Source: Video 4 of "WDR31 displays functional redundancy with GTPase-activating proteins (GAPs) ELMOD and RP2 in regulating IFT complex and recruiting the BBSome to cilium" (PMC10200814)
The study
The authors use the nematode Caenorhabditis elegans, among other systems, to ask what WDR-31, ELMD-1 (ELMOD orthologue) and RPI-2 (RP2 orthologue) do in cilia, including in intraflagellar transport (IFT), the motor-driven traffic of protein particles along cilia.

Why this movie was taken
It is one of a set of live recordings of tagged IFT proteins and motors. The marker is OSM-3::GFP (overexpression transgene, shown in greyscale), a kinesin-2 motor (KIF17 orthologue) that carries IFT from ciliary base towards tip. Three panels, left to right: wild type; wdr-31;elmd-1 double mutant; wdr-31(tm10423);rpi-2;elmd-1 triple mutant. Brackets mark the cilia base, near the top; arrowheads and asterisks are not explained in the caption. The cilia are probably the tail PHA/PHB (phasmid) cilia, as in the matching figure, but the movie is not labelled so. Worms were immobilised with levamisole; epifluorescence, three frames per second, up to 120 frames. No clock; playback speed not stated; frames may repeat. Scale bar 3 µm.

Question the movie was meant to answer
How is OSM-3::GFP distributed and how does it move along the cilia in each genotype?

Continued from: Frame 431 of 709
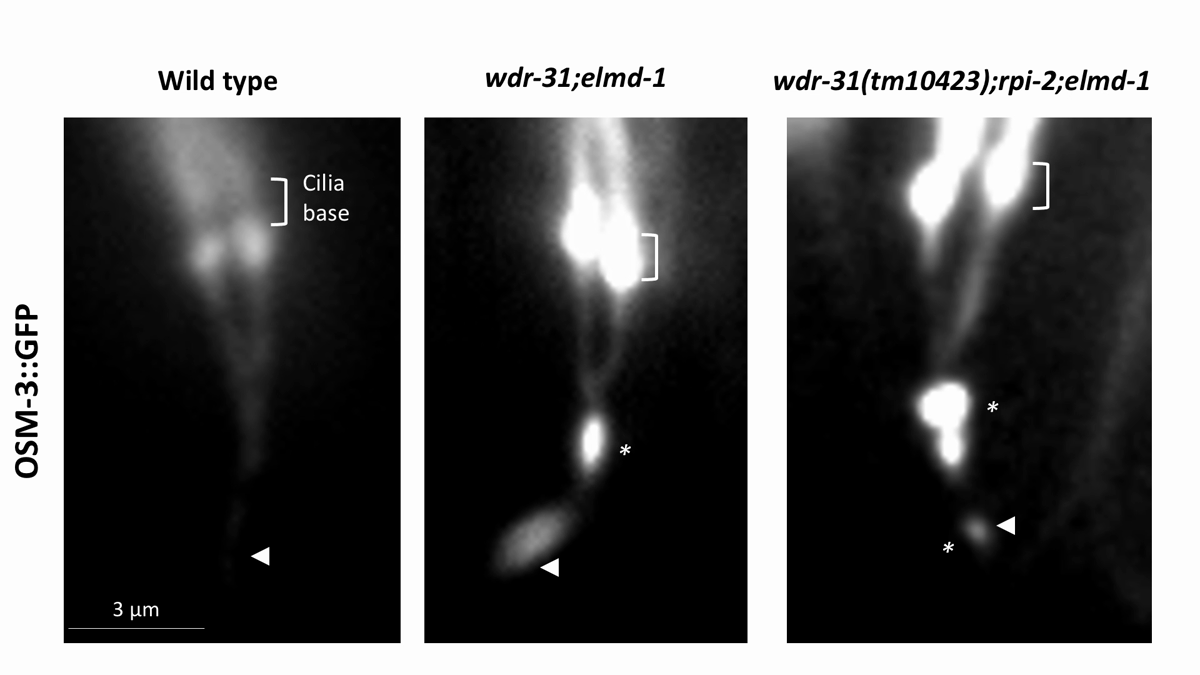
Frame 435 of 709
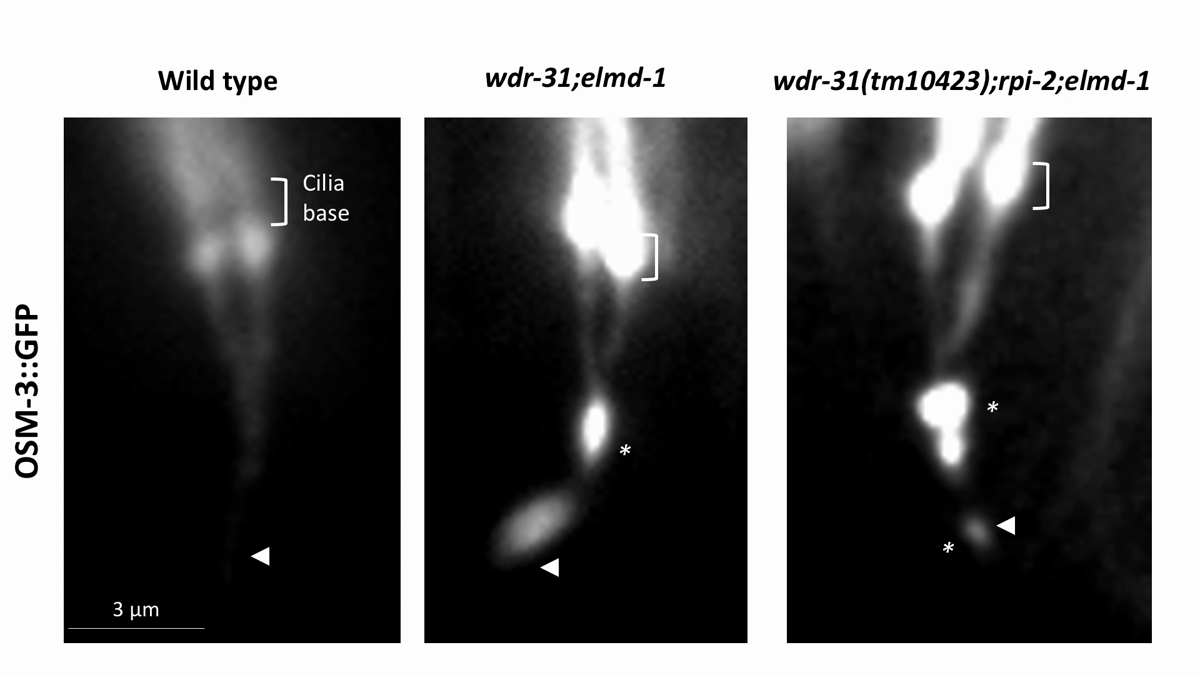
The double-mutant recording restarts for a third time, so its OSM-3 deposits are again not being moved by IFT. Bases, mid-cilium clump and distal swelling all step about 0.25 µm toward the dendrite, keeping their spacing, and the proximal cilia return to their straighter starting shape. The jumps come about 115 movie frames apart with the same slow drift between them.

Each pass covers nearly 13 s. At roughly 1 µm/s, IFT could cross these cilia in that time, and motor pulses do reach the clump during it, yet the deposits persist. Retention fits, and so does exchange in which arrival and departure balance. This replay adds no new evidence for either.

Wild-type and triple-mutant OSM-3 show only slight fluctuations, and the triple mutant's clump and tip spot stay put.

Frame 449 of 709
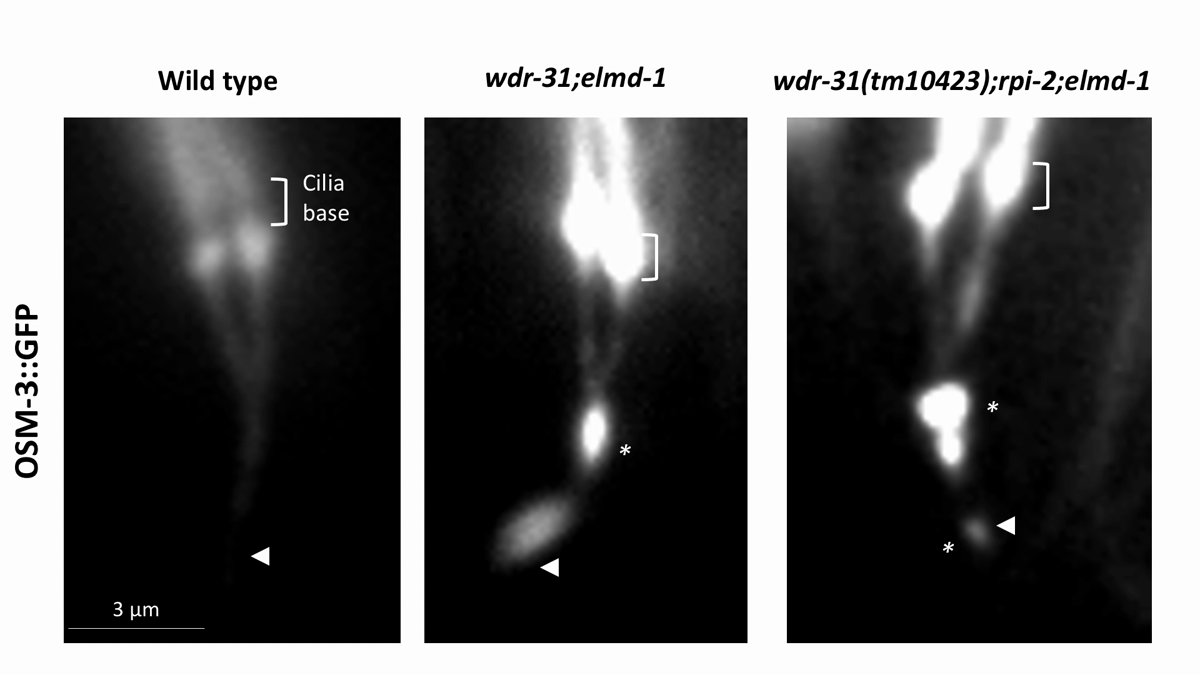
Wild-type cilia refill part of their distal shaft with OSM-3. The leading edge of the motor signal, which had stopped partway along, moves roughly 0.7 µm farther in about 1.5 s while the bases stay still, and the junction also holds motor. A train advancing into the empty stretch would do this. The edge moves at only about 0.5 µm/s, slower than the earlier trains, and the signal is now so dim that tilt could alter it.

The mutants' deposits do not change in that time. The double mutant replays the start of its recording: its clump and swelling creep less than 0.1 µm distally, and the patchier signal on its proximal cilia includes a pulse moving toward the clump at about 0.65 µm/s. In the triple mutant, the stretch on one proximal cilium shortens, but the lobed clump holds its shape and the tip spot remains. Motor therefore still travels up to the double mutant's deposit, with retention or balanced exchange at it.

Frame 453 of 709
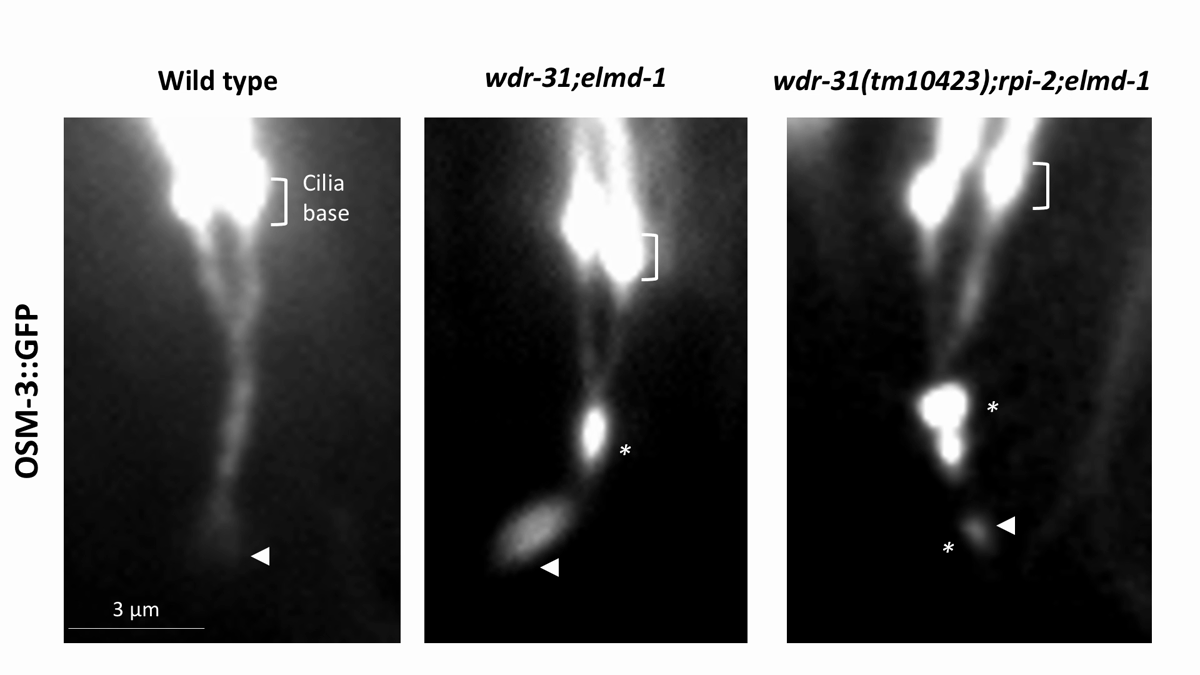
The wild-type cilia have not loaded new OSM-3 here. The dendrites, bases, whole shaft and even the background brighten at once, while the bases and the junction jump about 1 µm toward the dendrite, which no IFT train could do. The recording has returned from its bleached, drifted end to the image shown at frame 89. Bleaching and drift therefore account for much of the gradual dimming of this panel, although the stretches that travelled along the shaft were real transport. At full signal, wild-type motor spans the shaft to a faint tip, with no deposit like those in the mutants.

This wild-type pass holds 120 images, or 40 s at three frames per second, each shown for about three movie frames. On the same clock the double mutant's loop lasts nearly 13 s and the triple mutant's about 33 s. IFT could cross a cilium within either, yet the clumps persist.

Both mutants' deposits are unchanged.

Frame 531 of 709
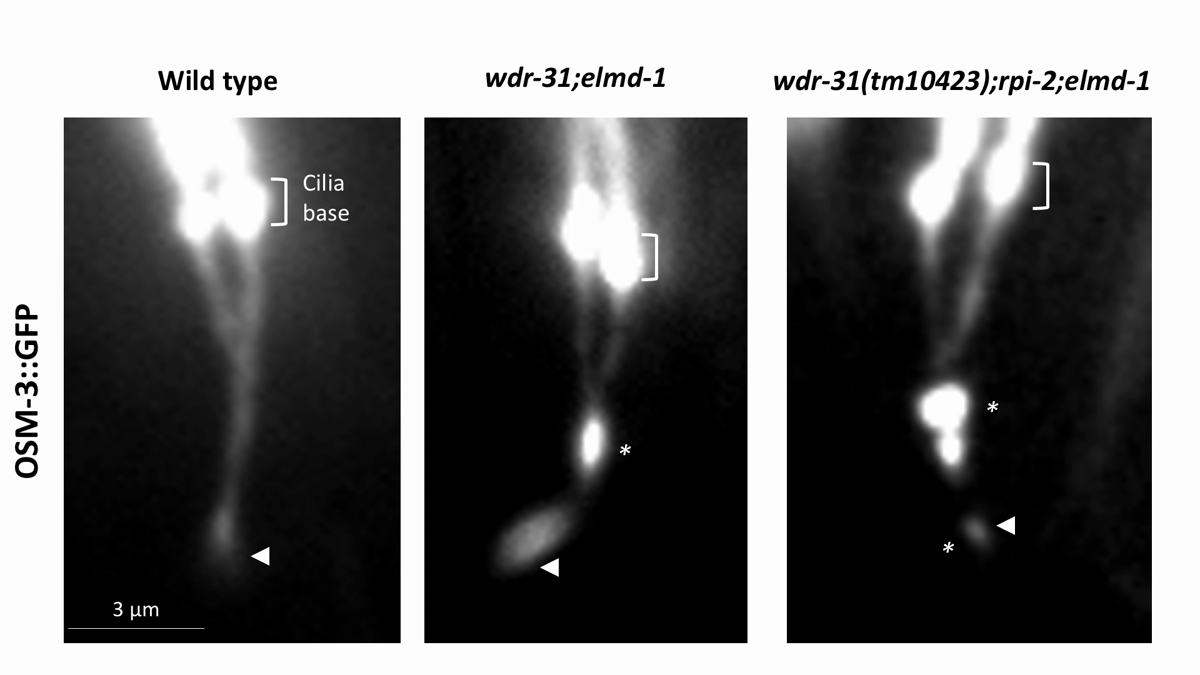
Wild-type cilia deliver OSM-3 to their tips as trains, in footage already shown between frames 89 and 167. The motor-rich stretch on the shaft reaches the tip first, and a tip concentration appears as it arrives. A second train then leaves the proximal cilia, crosses the junction and approaches the tip at about 1 µm/s. The tip concentration persists while bases, dendrites and background dim, so bleaching did not produce it. The bases and junction slide several tenths of a micrometre distally, which is drift. This is a replay, so it is not a second delivery.

The mutants' deposits neither clear nor visibly grow in these 8.6 s. In the double mutant, a pulse of motor passes down one proximal cilium to the clump at about 0.6 µm/s. In the triple mutant, a fainter enrichment creeps to the lobed clump at about 0.5 µm/s. Both were seen in earlier passes. The triple mutant's tip spot dims with its background, as bleaching would do.

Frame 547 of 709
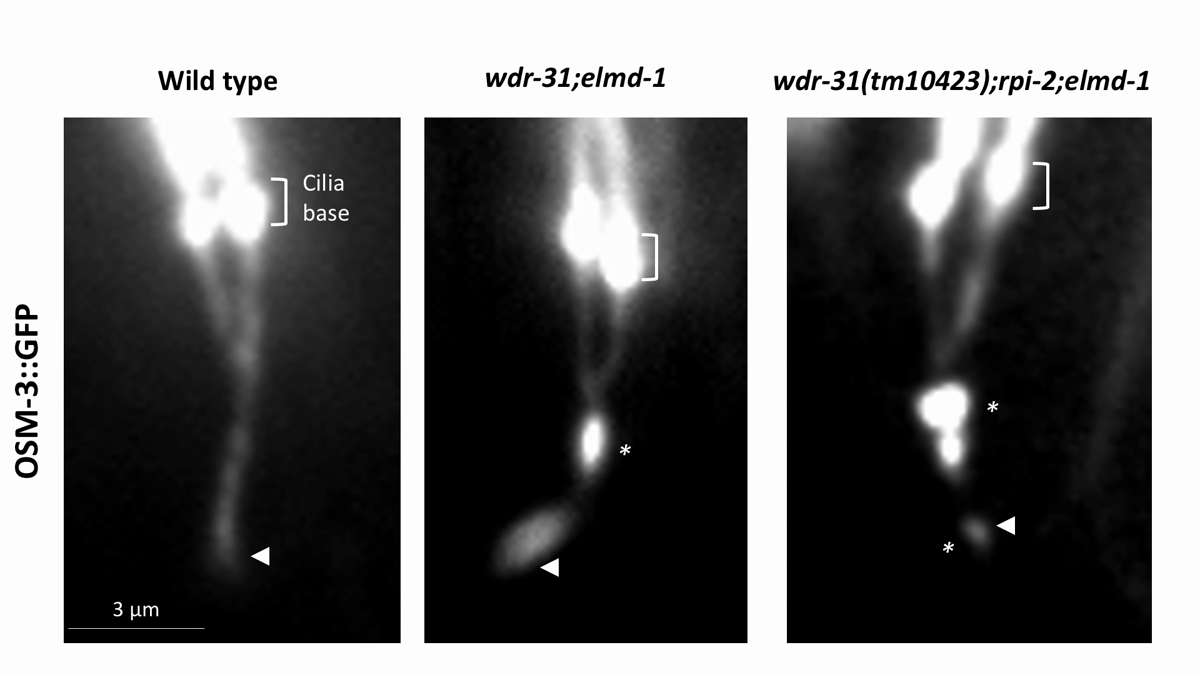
Wild-type cilia carry an OSM-3 train through the point where the two cilia meet. A motor-rich patch forms on one proximal cilium above the junction and advances roughly 1 µm to reach it in about a second, while the bases barely move, so drift does not explain it. At about 1.1 µm/s it keeps pace with the trains seen farther along these cilia, showing no slowing before the handover toward OSM-3-driven transport, although two overlapping trains could distort the speed. This repeats the start of the train described at frame 201. Farther along, the shaft breaks into brighter and dimmer stretches, and the tip concentration persists, slightly less distinct.

In both mutants, motor signal on the proximal cilia varies: the double mutant's becomes more even, and the triple mutant's stretch becomes more compact. Their clumps and distal deposits do not visibly change, and no pulse can be followed into either here.

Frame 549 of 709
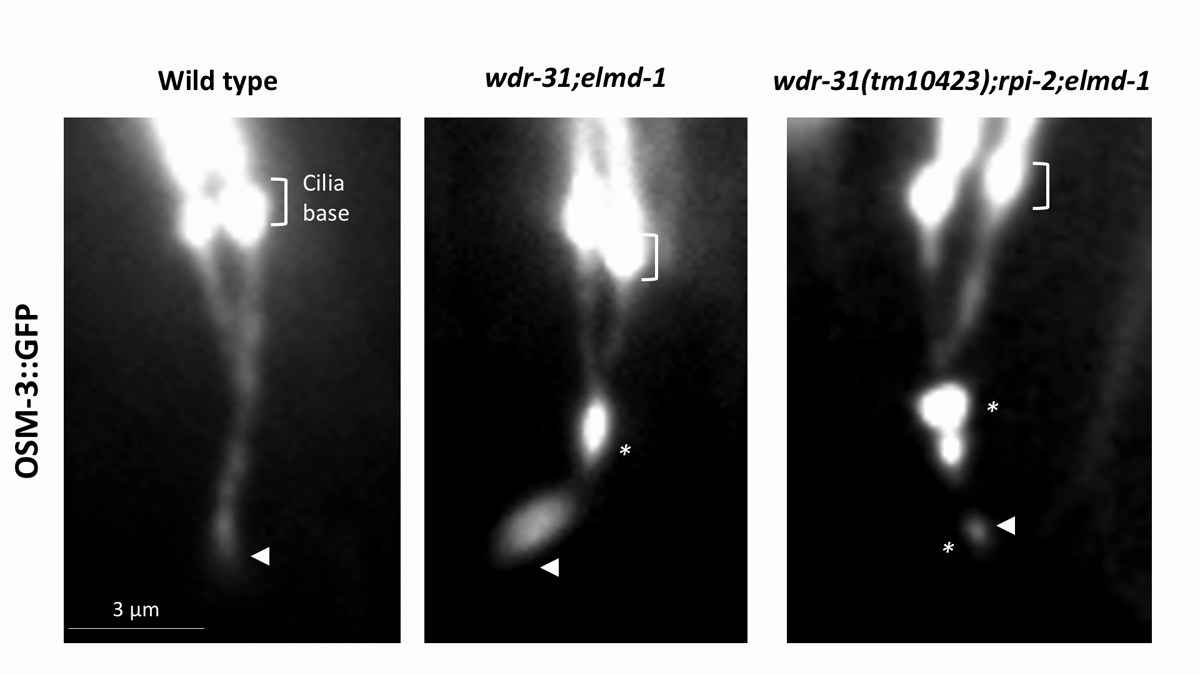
The double-mutant cilia have not moved any OSM-3 here. Bases, mid-cilium clump and distal swelling all jump about 0.25 µm toward the dendrite in one movie frame. This is the fourth restart of the panel, again about 115 movie frames after the last.

The cut sets the end of the recording beside its start. The clump keeps its place relative to the base to within roughly 0.1 µm, and is slightly narrower at the end, which bleaching, tilt or focus could explain. The deposits thus neither visibly grow nor clear over the loop of nearly 13 s, in which IFT could cross the cilium. Retention or balanced exchange fits, though saturation hides small changes in the clump. The different proximal signal cannot be read as traffic across the cut.

Wild-type OSM-3 fluctuates only slightly along the shaft, and the triple mutant's deposits stay put.

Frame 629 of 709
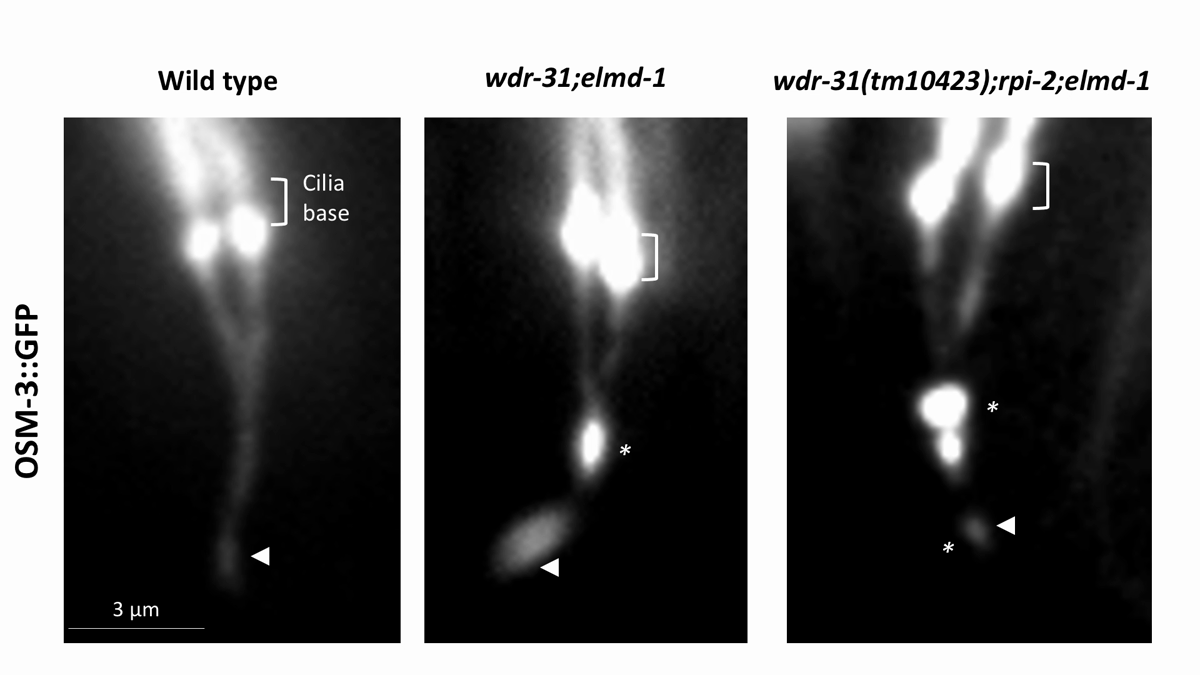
Wild-type cilia move OSM-3 outward in successive trains and vary the amount held at the tip. One train finishes its run down the shaft, a second travels from just beyond the base toward the junction at about 1 µm/s, and a third leaves the junction and advances about 1.3 µm at nearly 0.9 µm/s. The tip concentration fades, then partly returns, which bleaching could not do; departure followed by new delivery fits, though tilt or focus could mimic it. A brief streak pointing back toward the junction may be returning motor, but cannot be secured from one example. The bases and junction drift about 0.3 µm distally. These are events already shown up to frame 265, not a second cycle.

In the double mutant, clump, swelling and bases drift distally by the same amount, while pulses pass down the proximal cilia to the clump at about 0.4–0.6 µm/s. The triple mutant's lobed clump stays put and its tip spot dims slightly, probably through bleaching. Neither clump clears or visibly grows, as retention or balanced exchange would predict.

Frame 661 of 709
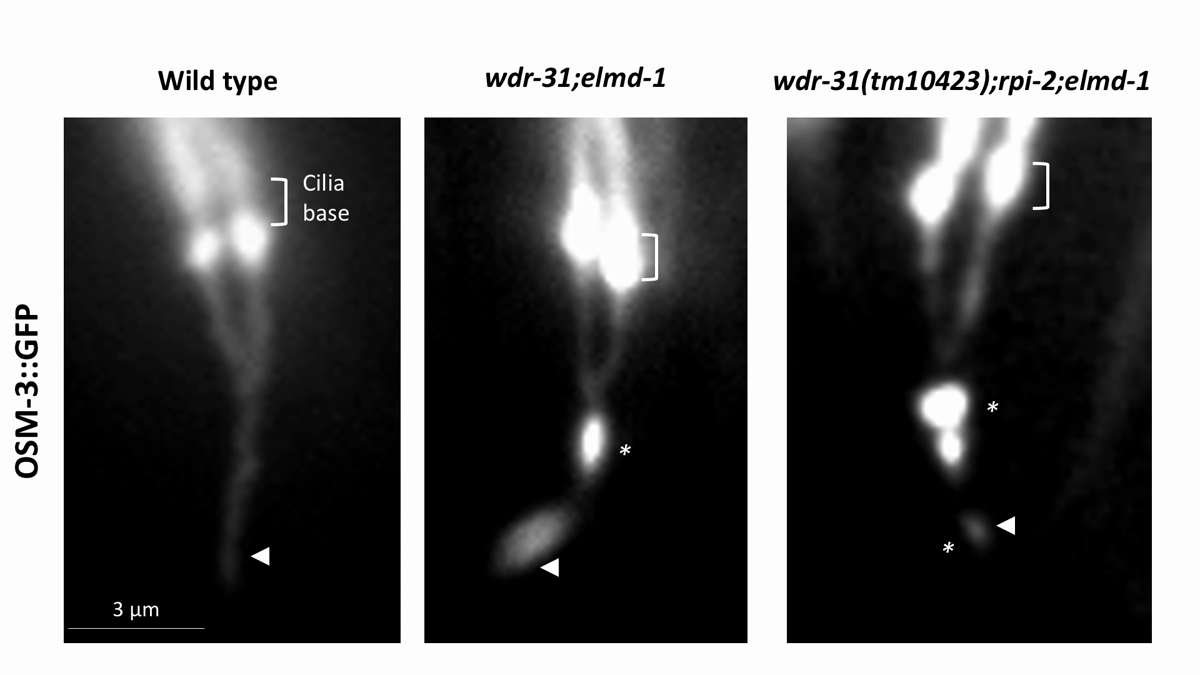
Wild-type cilia gather OSM-3 briefly near where they meet, then lose that enrichment. A compact patch appears on one proximal cilium just above the junction, stays at that spot for about 1.5 s while fading, and is gone by the end. The tip concentration strengthens while the patch is forming, then softens into a more even distal signal, which fits delivery followed by motor leaving the tip. The patch itself does not travel, so a paused train, overlapping trains or a focus change would serve equally well. The bases drift about 0.1 µm distally and dim, probably from bleaching.

This is the event seen around frame 283, replayed 364 movie frames later, and is not evidence of recurrence.

In both mutants, OSM-3 on the proximal cilia varies, becoming more even in the double mutant, without a pulse that can be followed. Their clumps and distal deposits hold still, leaving retention or balanced exchange as the better reading.

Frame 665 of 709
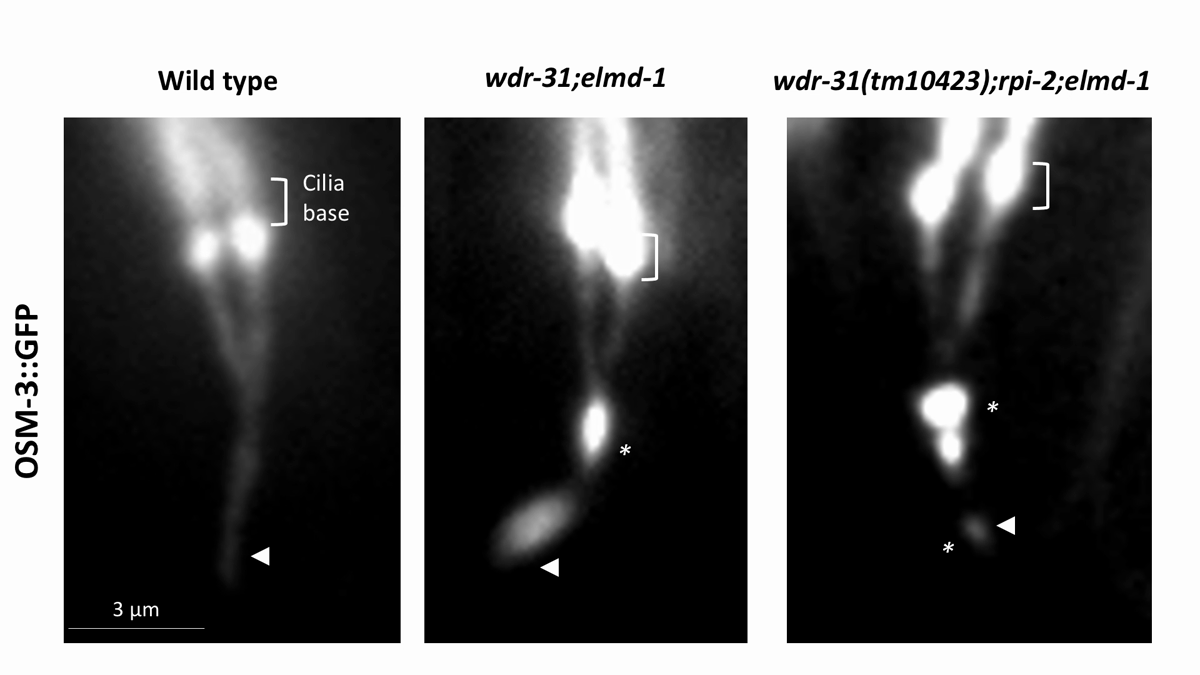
The double-mutant cilia have not transported their OSM-3 deposits here. Bases, mid-cilium clump and distal swelling all jump about 0.25 µm toward the dendrite together, in a fifth step about 115 movie frames after the last, so this is again the recording's end cut to its start.

The comparison shows how little the deposits change. Clump and bases differ in position by the same amount across the cut, so the clump has not travelled along the cilium. The clump is broader and the swelling brighter at the restart, as expected for unbleached signal, so their dimming during each loop need not mean that motor leaves. The motor deposits survive the recording in place, fitting retention or balanced exchange, but this replay adds no independent evidence.

Wild-type OSM-3 remains spread along the shaft with only slight fluctuations, and the triple mutant's lobed clump and tip spot stay put.

